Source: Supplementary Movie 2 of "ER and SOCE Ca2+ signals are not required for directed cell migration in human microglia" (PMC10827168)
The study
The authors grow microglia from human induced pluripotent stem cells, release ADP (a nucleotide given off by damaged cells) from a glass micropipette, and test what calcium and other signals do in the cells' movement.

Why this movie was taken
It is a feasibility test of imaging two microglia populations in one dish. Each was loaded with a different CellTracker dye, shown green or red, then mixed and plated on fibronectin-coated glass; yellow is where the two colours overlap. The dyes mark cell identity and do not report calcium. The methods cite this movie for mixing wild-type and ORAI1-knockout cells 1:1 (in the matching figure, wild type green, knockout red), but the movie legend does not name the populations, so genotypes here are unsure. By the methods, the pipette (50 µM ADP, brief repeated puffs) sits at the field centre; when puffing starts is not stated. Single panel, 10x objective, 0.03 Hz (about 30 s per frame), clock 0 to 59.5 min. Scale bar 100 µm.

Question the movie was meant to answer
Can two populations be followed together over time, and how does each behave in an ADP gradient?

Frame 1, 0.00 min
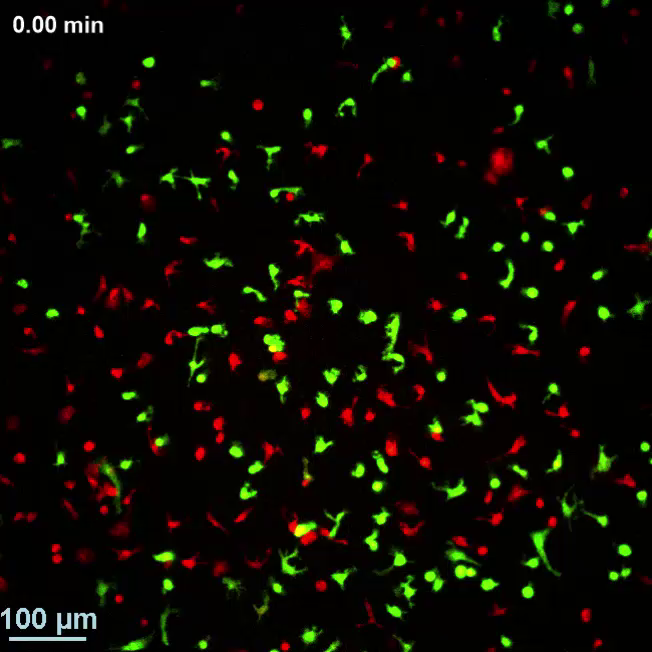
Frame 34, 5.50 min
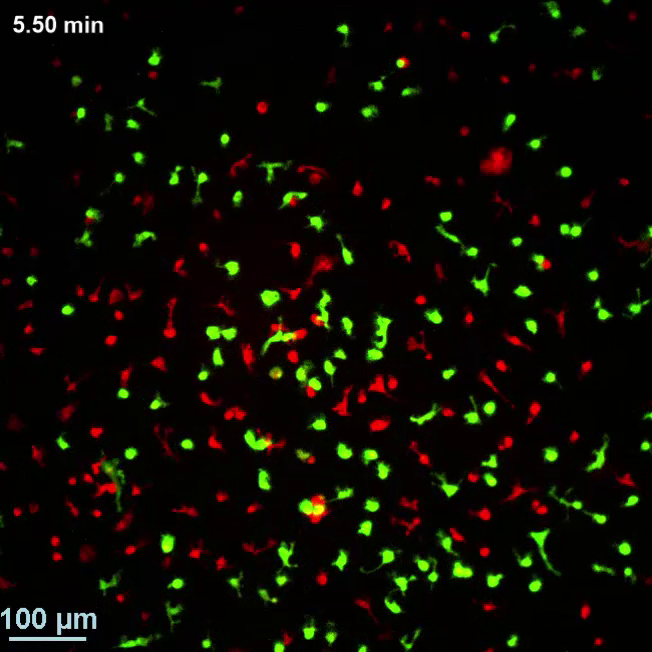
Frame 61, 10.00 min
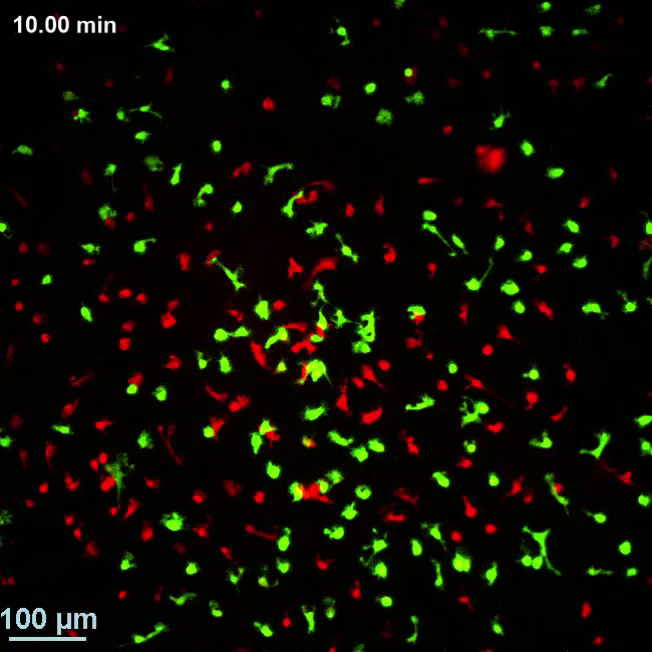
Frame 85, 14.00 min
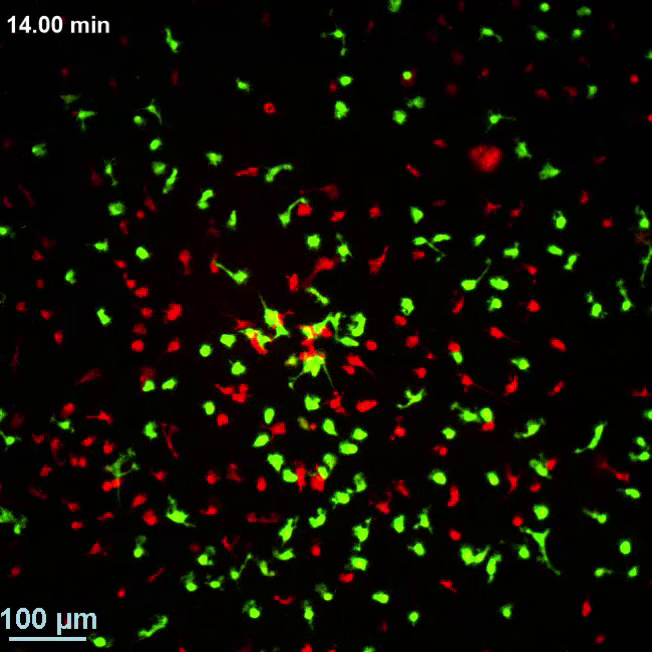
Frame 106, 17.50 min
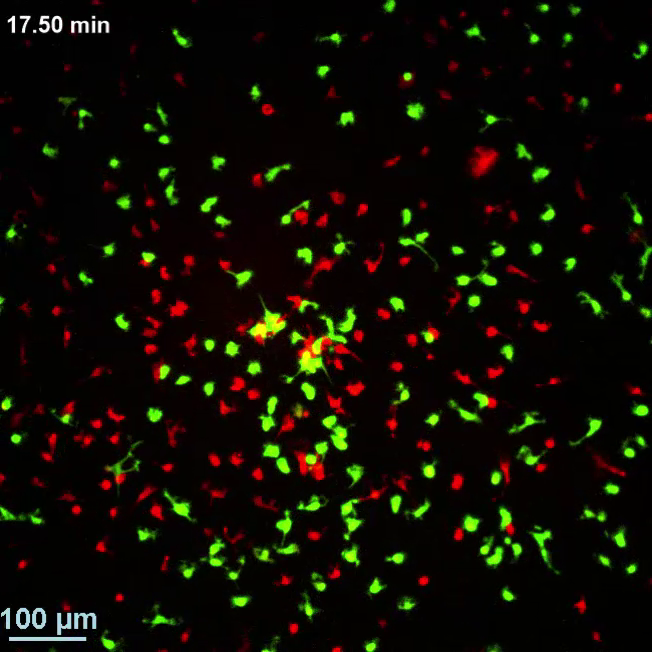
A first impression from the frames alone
Outer microglia start together at about 3 min while inner cells slow. Tracking in the notes shows outer cells advancing at only about 0.5 µm/min, then switching within about half a minute to about 2.5 µm/min on all sides. Inner cells fall from about 3.5 to about 2 µm/min by 6–7 min. A front spreading by simple diffusion should recruit distance bands one after another rather than synchronously. The start could reflect a threshold crossing, a change in puffing, or a fast relay (for example ATP release between cells) that resets the whole field. Both identities switch together, so the trigger is probably extracellular and shared. The timing is seen; the cause is inferred.

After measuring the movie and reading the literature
Distant microglia join the crawl minutes later
In one dish, most human microglia 300-430 µm from an ADP pipette began crawling toward it about three minutes into the movie, but the data cannot show whether they started together or in order of distance, and the start of ADP puffing is an ordinary explanation.

Microglia crawl toward ADP from injured cells. Here two dyed populations do so around a pipette. The first reader saw outer cells start together at about 3 min and argued that plain diffusion could not do this.

The outer speed-up is real in this dish. At 300-430 µm, 88 of 108 tracked cells moved inward faster at 5-8 than at 0-2 min, and 59 of 108 crossed from below to above 1 µm/min; 26 were already fast and 26 stayed slow later. The mean rises from 0.47 to 2.85 µm/min with a break at 3.25 min, in every quadrant and both colours. There is no splice or focus jump, and removing drift leaves it.

Whether they start together is undecided. Band breaks rise outward, 1.8 to 3.7 min, and single-cell onsets correlate weakly with radius (p=0.012; not in red cells alone). I first read this as ordered recruitment. A synthetic synchronous start does not exclude chance: p=0.09 for the bands and 0.30 for the cell-level fit, with only 53% power for a trend this size. So neither synchrony nor ordering is shown. The mean takes about 1.5-2 min to rise, not half a minute. Inner slowing is weak: 44 of 72 cells slowed, 28 sped up, and net speed at 120-240 µm hardly changed.

Even true synchrony would not require a relay. A simple diffusion model with assumed constants crosses this zone in seconds to minutes depending on threshold. In Movie 1, after two minutes of mostly central activity, calcium jumps across most of the field at 2.0-2.1 min, with upper outer cells about 15 s later than the centre. Motion there rises weakly about 2.5 min later at 300-360 µm, while 360-430 µm was already drifting inward. I infer that the jump is puff onset.

The paper gives the ordinary reading: a 2-5 min baseline before puffing, distance-graded calcium, and near-zero inward speed in sham. It plots line speed for the mixed populations against distance, averaged over time, but not onset. Puff onset, or continued ADP spread from a source already on, is most likely. Early motion of inner cells (59 of 72 above 1 µm/min) implies a gradient at clock 0; a leak is inferred.

A nucleotide relay is known in BV-2 cells and is not excluded, but nothing here requires it. A puff log, in-dish tracer and apyrase would decide. What is new is only the timing in one dish, so interest is low.

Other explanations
1. Cell-to-cell nucleotide relay or true field-wide reset, about 8%. For: nucleotide calcium waves exist in BV-2 microglia at 10.43 µm/s, and a synchronous start is not excluded here. Against: a synchronous start also follows from puff onset, since transport over 300-430 µm can take under a minute. Movie 1 calcium spreads outward in some 10-15 s by eye, which jet flow, shear or diffusion could also give. No blocker test.
2. Cells polarising slowly after near-simultaneous ADP arrival, about 20% as a contributor (overlaps the main account). For: in Movie 1 outer motion at 300-360 µm follows calcium by about 2.5 min. Against: those tracks are weak and noisy, 360-430 µm already moved inward at 0.5-0.8 µm/min before the jump, and the field responds unevenly.
3. Focus, stage or splice artefact, about 3%. For: a common upward velocity of 0.7-1.0 µm/min appears from about 3.5 min. Against: inward motion is seen in all quadrants and survives drift removal; no splice or focus step.
4. Inner slowing from crowding, arrival, desensitisation or a flatter gradient: not separable, and the slowing is itself weak (44 of 72 cells).

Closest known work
Nearest: PMC10827168, the source (passages opened), and its published version PMC12424127 (passages opened): same assay, calcium later and migration weaker with distance. Left as new: only the clock time of the outer motility start in one movie.
PMC5553643 (passages opened): ATP/ADP calcium waves in BV-2 microglia via P2Y12/13; mechanical trigger, calcium rather than crawling.
PMC8906810 (passages opened): human iPSC microglia speed up with ADP and migrate up ADP gradients; no onset-radius analysis.
PMC8262914 and PMC4794234 (neutrophil relay, self-generated gradients): search listings only, not opened.

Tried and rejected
Outward ordering as a claim: dropped after the synchronous-null tests (p=0.30; p=0.09, power 53%). Repeated or spliced frames, focus and brightness steps: none at 3 min. Drift: present but not the cause. Dye difference in onset: p=0.30. Pipette shift: not seen for inner cells; the outer-band fit at 4-7 min lay higher, broad and near the search edge, and is unexplained. A check failed and was rerun as a check. A direct puff signature in Movie 2 was not sought beyond brightness, sharpness and drift.

